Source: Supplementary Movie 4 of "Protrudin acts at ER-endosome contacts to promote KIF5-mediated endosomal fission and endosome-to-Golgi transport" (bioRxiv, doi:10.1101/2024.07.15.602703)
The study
The authors ask whether protrudin, a membrane protein anchored in the endoplasmic reticulum (ER), has a role in the behaviour of the tubules that carry cargo out of early sorting endosomes. They work in human cell lines and in human neurons made from stem cells.

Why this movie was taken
To examine the physical relationship between protrudin and SNX1-positive endosomes in living cells. MRC5 human fibroblasts stably express mCherry-SNX1, shown in green, and EGFP-protrudin, shown in purple (display colours, not the colours of the fluorescent proteins). SNX1 marks endosomes and the endosomal tubules that traffic to the Golgi. Where the two colours overlap, pixels look white. No depletion or drug treatment is stated. It is a single merged panel, from a widefield microscope at 37 °C, acquired at 2 frames per second (500 ms per frame) and rendered at 30 frames per second. If no frames were dropped, the 50 frames cover about 25 s. No clock or scale bar is visible in the frames checked.

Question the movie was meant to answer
How are the SNX1 and protrudin signals positioned relative to each other, and how does each behave over time?

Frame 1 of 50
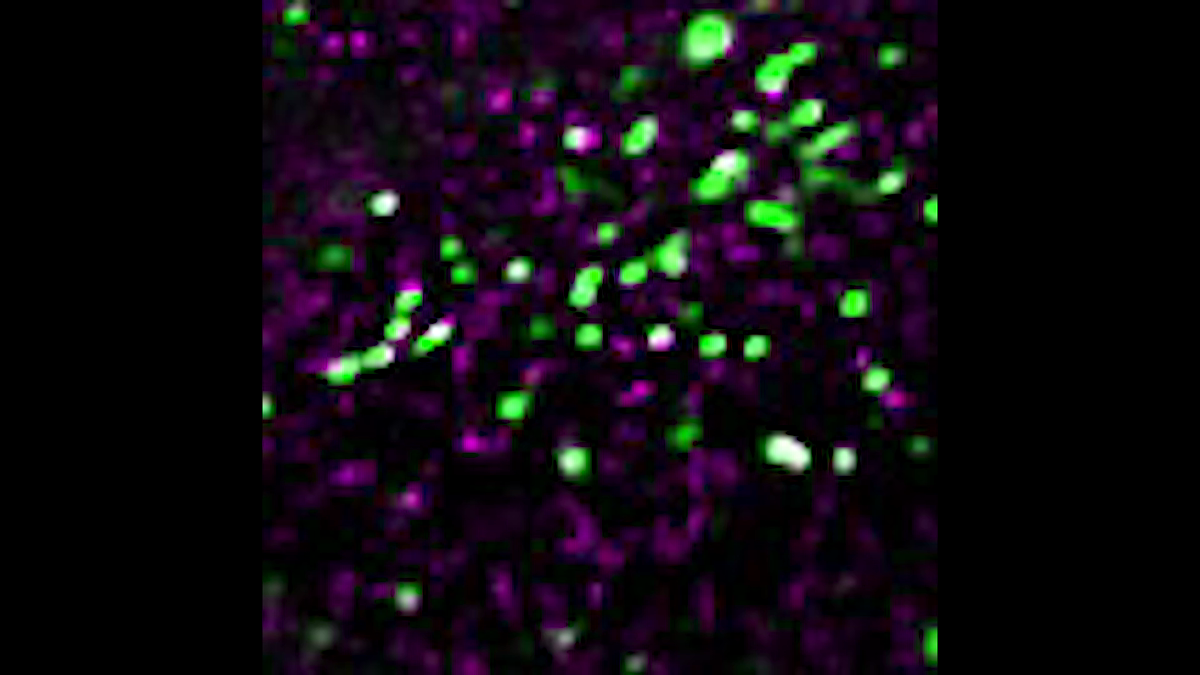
Endosomes in this fibroblast sort cargo by drawing part of their membrane into narrow tubules, which must break off to carry that cargo toward the Golgi. SNX1 binds phosphoinositide-rich endosomal membrane and, with partner sorting nexins, helps bend and coat those tubules. Protrudin sits in the ER membrane; in other work it binds the ER protein VAP, endosomal lipids and Rab7, and kinesin-1, so it could hold ER against an endosome. ER contacts are also known to promote endosomal tubule fission. The movie asks whether protrudin stays beside SNX1 structures as they move and change shape.

At the start, SNX1 marks many separate rounded endosomes along with elongated or beaded structures, probably tubules or closely packed endosomes. Protrudin is spread through the cytoplasm as faint patches, as expected for ER, but is concentrated at many SNX1 structures. Its enrichment is uneven: some endosomes overlap with it almost entirely, others carry it on one side or at one end, including along the beaded row, and several show little. That variation argues against simple bleed-through between channels. Overlap at widefield resolution shows proximity, not membrane contact, and a single frame cannot distinguish lasting association from chance crossing.

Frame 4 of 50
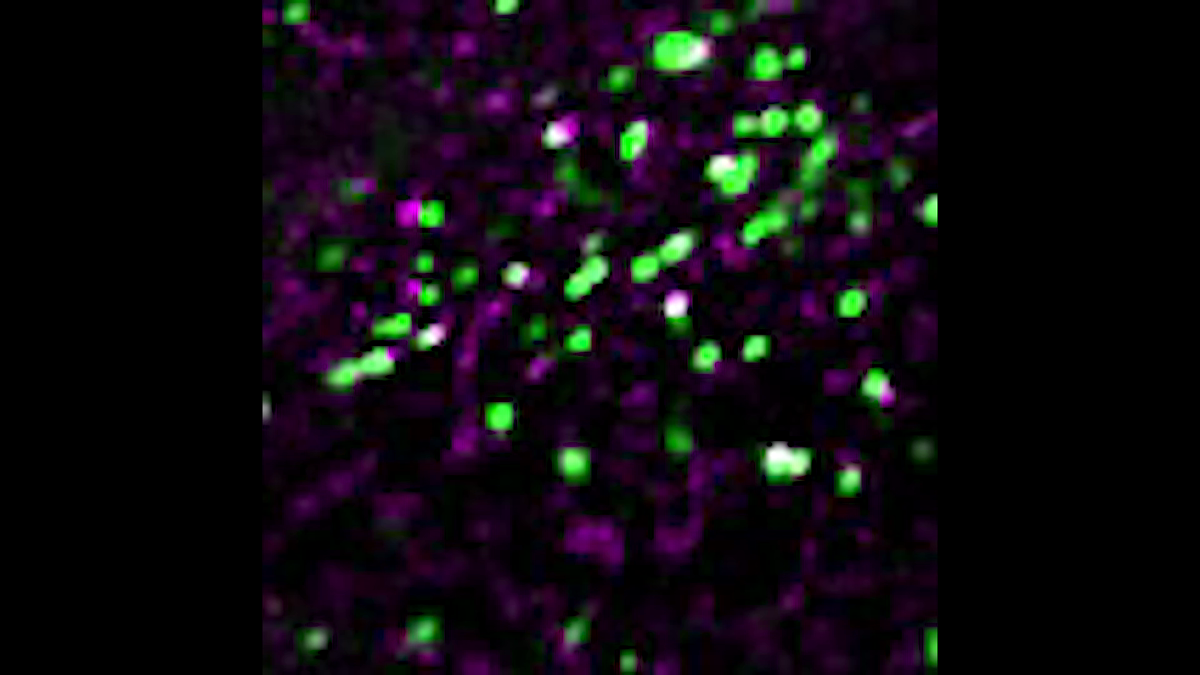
Several SNX1 endosomes move or change shape within about 1.5 s while protrudin stays with them, which is unlikely to be chance crossing. One protrudin-rich endosome near the centre hops a short distance, and another on the left sits still, then jumps, probably driven by microtubule motors. In both, protrudin briefly lags behind SNX1 along the direction of travel, and in the central one the two overlap again once it has moved. Sequential capture of the two channels could create that lag, so it need not mean separation.

The large clustered endosome changes from elongated to rounded to lobed, yet keeps protrudin concentrated on one side, suggesting a persistent local domain. The beaded row opens gaps and breaks into shorter pieces, one with protrudin beside it. This could be tubule fission or neighbouring endosomes drifting apart; no connecting membrane is resolved. Away from endosomes, faint protrudin draws out thin straight and hooked strands in the sparser cytoplasm, as ER tubules would, so the reporter probably does label ER as well as the foci on endosomes.

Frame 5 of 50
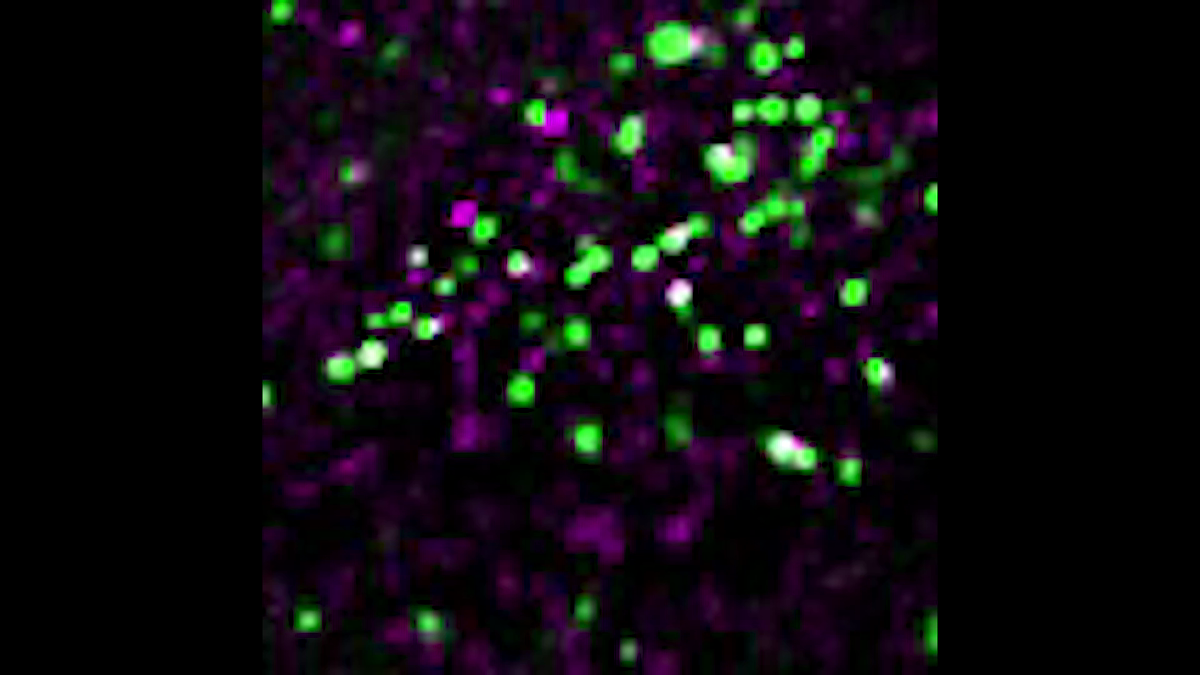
Protrudin keeps company with fast-moving SNX1 endosomes. One on the left makes a long run within half a second, far beyond the small shift shared by the whole field, and its protrudin focus travels with it. Another near the centre heads the opposite way. In both, protrudin trails whichever way they travel, so sequential channel capture, or real drag on an ER tether, could produce the gap. On slower endosomes, such as the large one at the top, protrudin stays on one side, which timing alone does not easily explain. Two SNX1 spots with little protrudin also move, so strong enrichment is not needed for motion.

Several elongated SNX1 structures become more beaded: two on the left open gaps, and one near the centre shows an additional SNX1 spot at its end, with protrudin concentrated just beside it. That position would suit ER-associated tubule fission, but this may equally be stretching or neighbouring endosomes moving apart; no break is resolved.

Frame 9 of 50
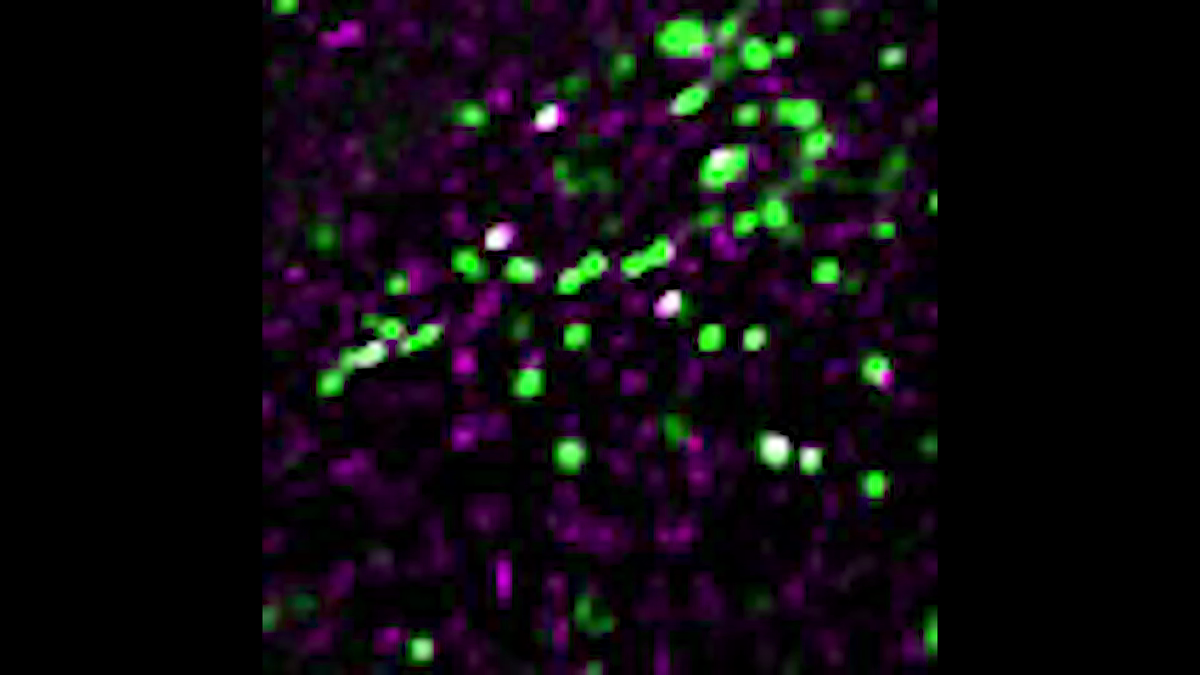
SNX1 endosomes and protrudin rejoin when the runs end, so the gaps seen at frame 5 did not mark lost association. Both fast endosomes on the left slow sharply, and protrudin overlaps them within about 0.5 to 1 s and stays there. That favours sequential capture as the cause of the lag, though a stretched ER tether relaxing would look similar.

The best fission candidate is the two-lobed, protrudin-rich structure at lower right: it separates within about 1 s, stays apart, and both parts carry protrudin. In the central row, the two larger SNX1 beads draw into one elongated profile that shifts away from the small end spot, with protrudin on the end facing the widening gap. ER could be helping sever a tubule there, but neighbouring endosomes parting remains possible.

On the left, one beaded SNX1 structure closes its gap, reopens and rejoins, so such gaps alone are not evidence of fission. The straight protrudin strand nearby, probably an ER tubule, holds its place until frame 8 and then breaks into patches.

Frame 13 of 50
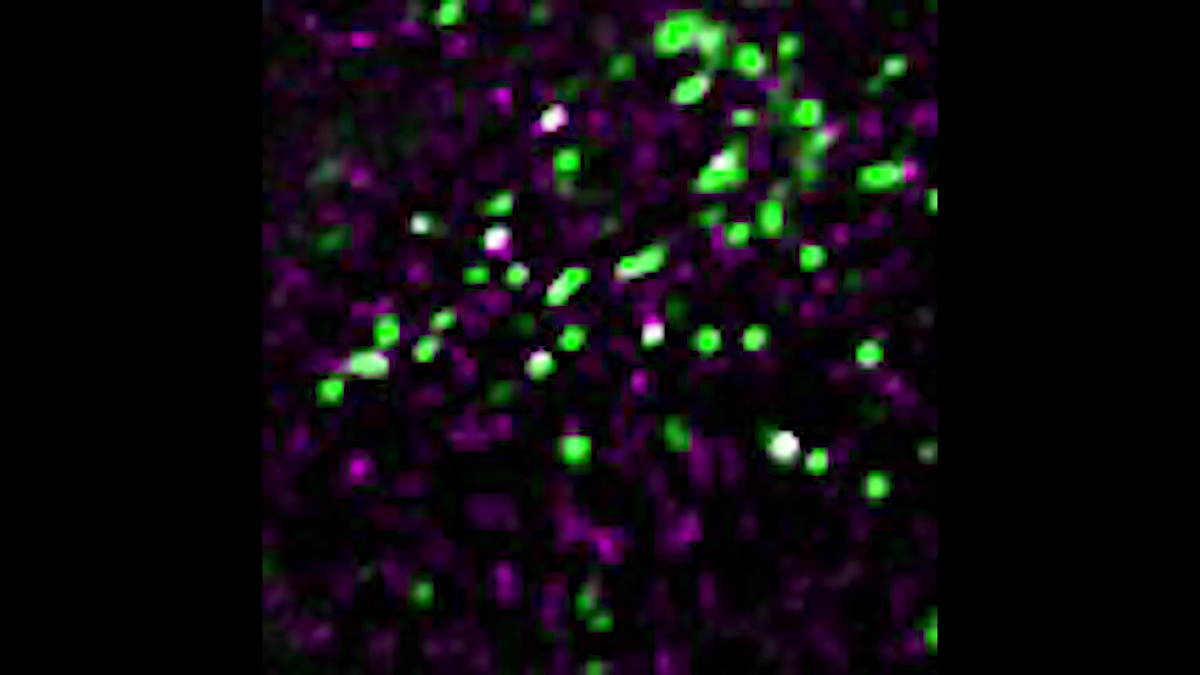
A protrudin-rich endosome left of centre probably extends and releases an SNX1 tubule. SNX1 emerges at its edge, lengthens away from the body over about 1 s, then lies as a separate piece across a clear gap by frame 13. Protrudin stays with the parent, overlapping the base of the extension and concentrating on the far side, while the released piece carries little. ER held at the body could help sever a tubule from its base, but protrudin is not resolved at the neck, and a passing endosome or out-of-focus link remains possible.

The lower-right pair stays apart for another 2 s, supporting real separation, although the smaller member loses most of its protrudin signal. Neighbouring beads in the central row part and then rejoin. The elongated profile beside them now has protrudin mainly at its opposite end, which weakens my frame 9 suggestion that protrudin marked a severing site there. Protrudin association therefore lasts on some endosomes but shifts or fades on others.

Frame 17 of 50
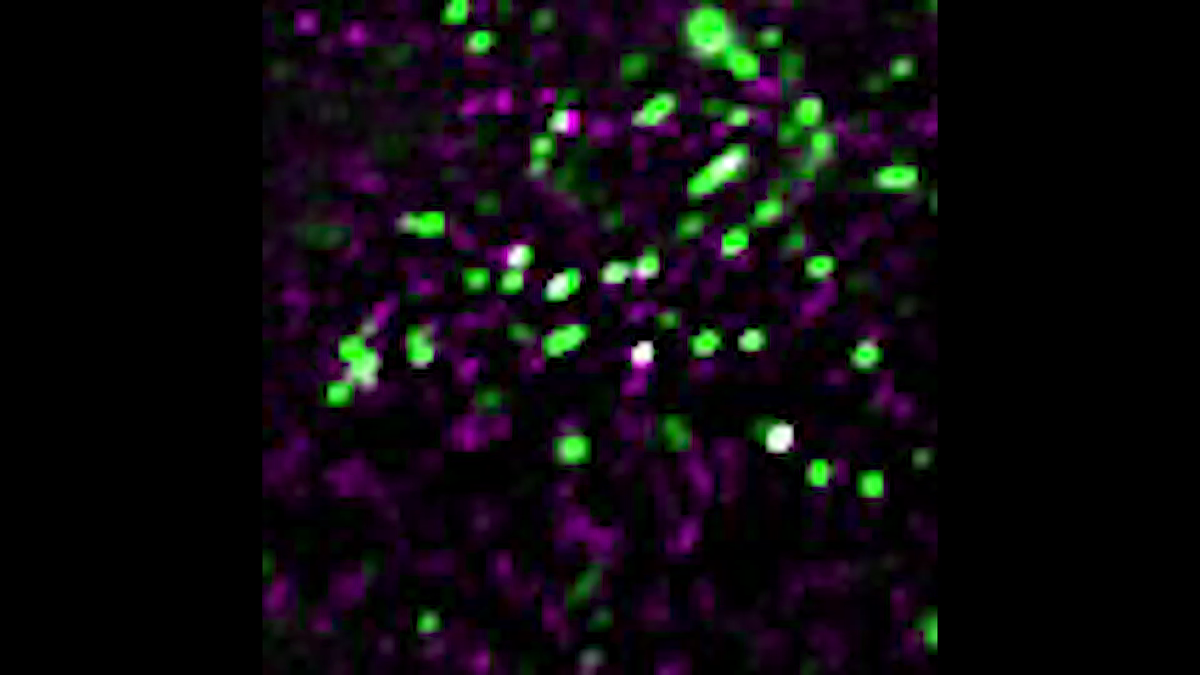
The proposed tubule release left of centre now looks more convincing: the SNX1 piece keeps moving away, probably by motor transport, until it lies beside another endosome, while its parent drifts the opposite way. Protrudin stays with the parent but shifts between its sides, and the released piece still carries little. The lower-right pair also moves farther apart. Upper right, one endosome lengthens over about 1.5 s with protrudin concentrated towards one end, so the association can persist as membrane extends.

The elongated central profile narrows into two protrudin-overlapping beads at frame 17, with a bright protrudin focus at the neck between them. ER could be at a severing site there, though the beads still touch.

At far left, an SNX1 arm stretches out of the row and then draws back into lobes. Protrudin forms a small focus and strand just beyond its tip, leaving a faint SNX1 bead between the two, so an ER tubule may be meeting the end of an endosomal one. Below the central row, a protrudin-rich endosome meets its neighbour and forms one elongated profile; its protrudin falls as they meet, suggesting weakened contact or a change in focus.

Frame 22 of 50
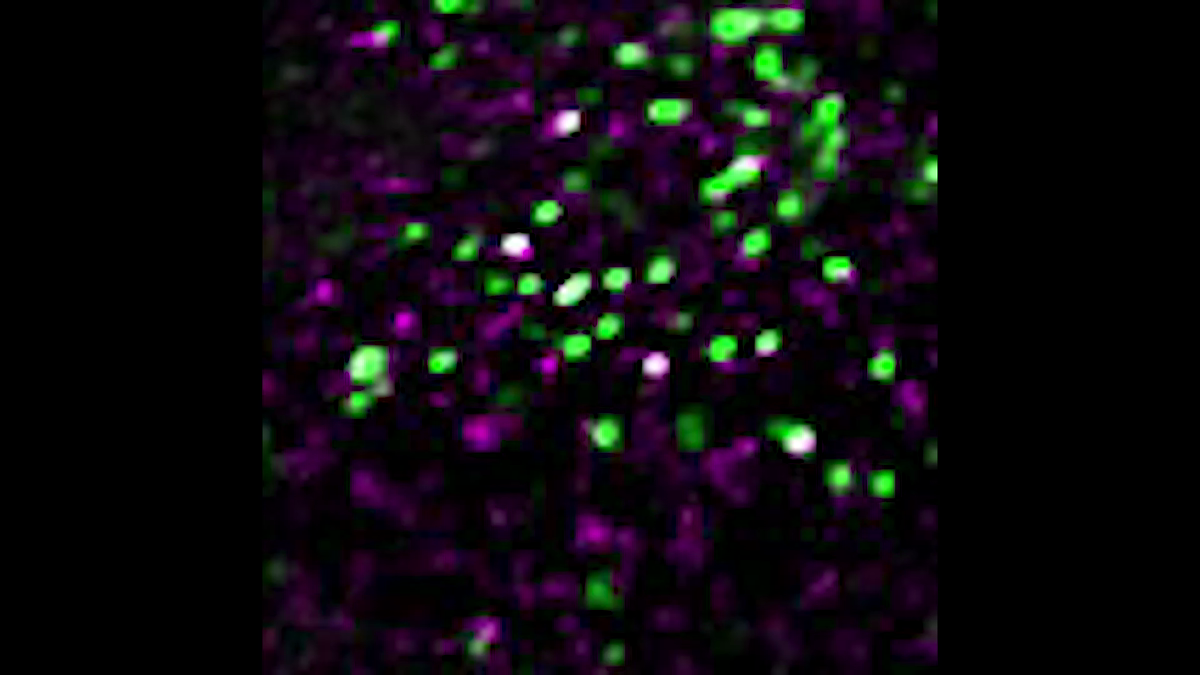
The elongated central profile has now come fully apart: its two SNX1 beads open a gap by frame 18 and stay separate for at least 2 s. Both carry protrudin, and a faint protrudin patch briefly lies in the gap, so this is a reasonable candidate for ER-associated fission, although two docked endosomes could part the same way.

Protrudin does not mark every split. On the left, an elongated SNX1 profile comes apart within 0.5 s; one part stays, and the other, with little protrudin, runs toward a protrudin-rich endosome and slows beside it over about 1 s. The profile below the central row splits after about 1.5 s joined, with no protrudin focus in the new gap, so that merger was perhaps only close apposition.

Beside the far-left cluster, an SNX1 bead overlaps the protrudin focus for about 1 s, from frame 18, and then is gone, probably running on as the bead that travels away. The protrudin focus stays in place without SNX1 for more than 1 s, longer than channel timing could explain, so it is probably a fixed ER site that the bead visited. The long upper-right endosome narrows and bends yet keeps protrudin toward the same end.

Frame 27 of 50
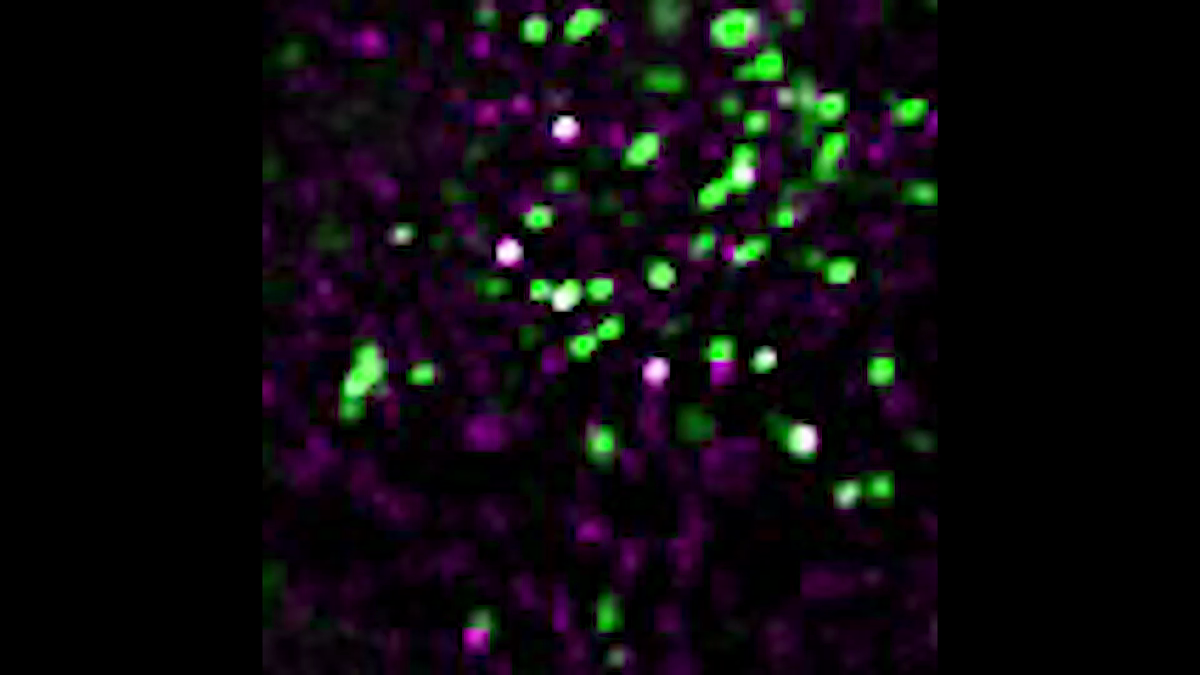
SNX1 membranes keep meeting and parting, and over this interval protrudin mostly stays with particular endosomes rather than marking where they join or separate. In the central row, one of the beads that parted after frame 17 meets the elongated protrudin-rich endosome, stays against it for about 1 s, then parts. Protrudin remains concentrated toward the side away from that junction, so this looks more like brief docking than protrudin-marked fission. The pair below regroups into one profile, again narrowing at its middle.

The long upper-right endosome refines frame 22: SNX1 now extends past both sides of its protrudin focus, leaving protrudin near a bend rather than at one end. ER could be holding a branch or future severing point there, but no break follows, and an overlapping neighbour could contribute.

The lower-right protrudin-rich endosome loses most of its SNX1 side lobe within about 1 s yet keeps its protrudin; the lobe may have retracted or left focus. Several rounded endosomes also remain protrudin-rich. The lone protrudin focus beside the far-left cluster dims in place without SNX1 returning, so protrudin can also concentrate briefly where no SNX1 endosome is visible.

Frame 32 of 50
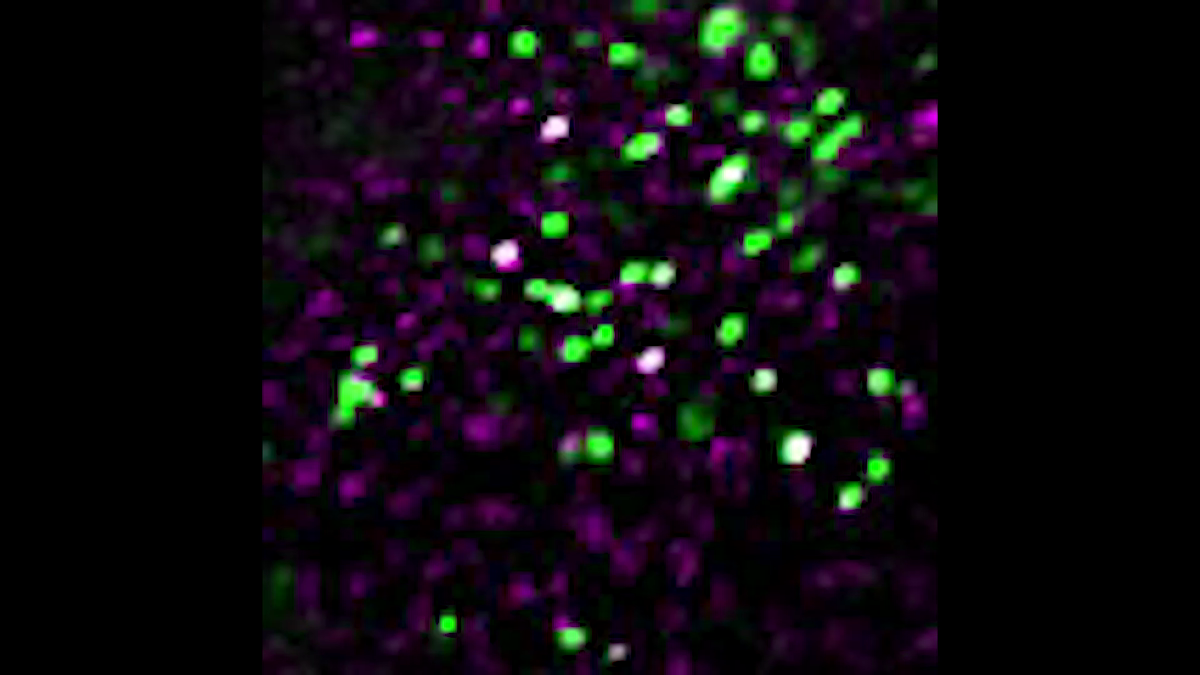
The long upper-right endosome most likely shortens by drawing its SNX1 arm back in. It stays extended for about 2 s, then becomes compact within 0.5 s and leaves no detached piece beside it. Protrudin remains at its upper end throughout, so frame 27's possible severing point gains no support; the ER association here outlasts the extension, although tilting out of focus could also shorten the profile.

Beside the central row, a rounded endosome elongates and resolves into two bodies within about 1 s. One reaches the row's end bead, then returns against its partner, with protrudin again trailing its motion. Because a small neighbour vanishes just as the elongation appears, endosomes meeting and regrouping explain this at least as well as fission.

The far-left cluster opens a gap at its upper end only at the last moment, while protrudin sits along its side. Several rounded endosomes barely move and stay protrudin-rich, as before, so stable association does not require ongoing tubule remodelling.

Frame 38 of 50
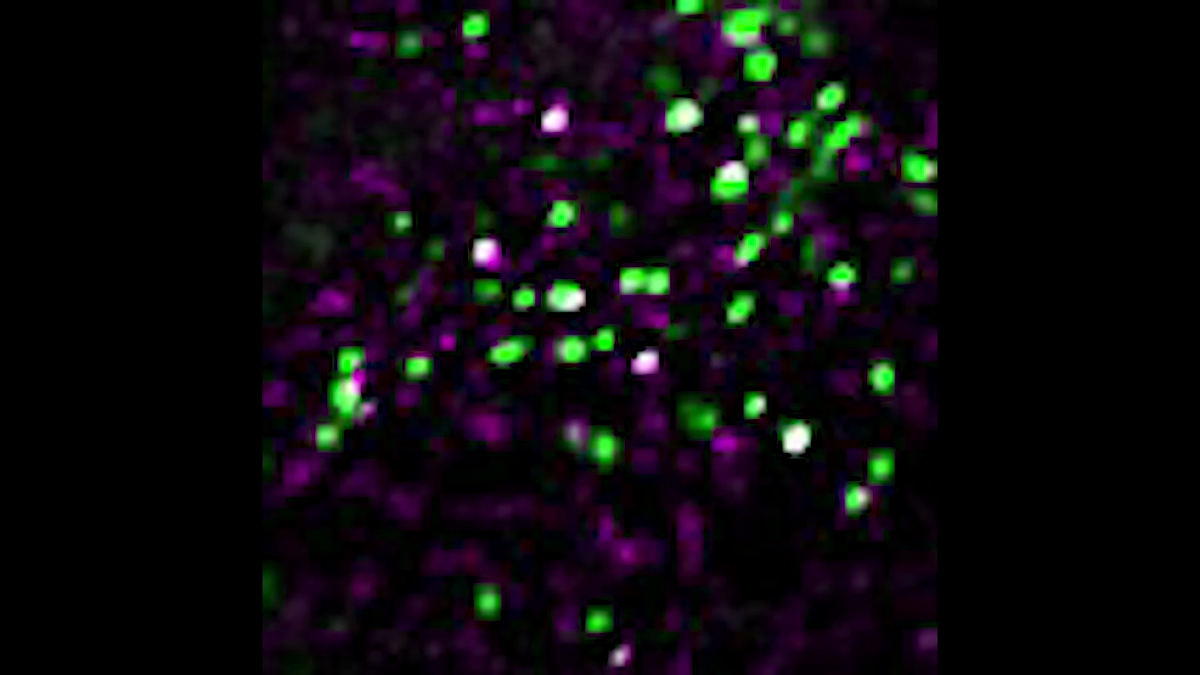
The now compact upper-right endosome gains a thin SNX1 link to the neighbouring bead. It appears at frame 33, is most continuous at frame 34, and has condensed by frame 37 to 38 into a small separate spot lying between the two. Protrudin caps the side of the endosome facing the link and sits beside its base, while the link carries little. This could be a short tubule forming and breaking near an ER contact, but it may belong to the neighbour or have drifted through focus.

Above the central rows, an elongated SNX1 endosome reaches a protrudin-rich neighbour within about 1 s, stays end to end for roughly 1.5 s, and overlaps it as one rounded body at frame 38. One frame of overlap cannot separate fusion from close docking.

In the central row, a bead with little protrudin rests against the protrudin-rich endosome for about 1 s. It then leaves that side as a similar bead appears beyond, travels to a faint spot and elongates. Motor transport past the endosome is likeliest, and the endosome keeps its protrudin. At far left the cluster opens a gap at its lower end too, yet protrudin gathers nearer the upper junction.

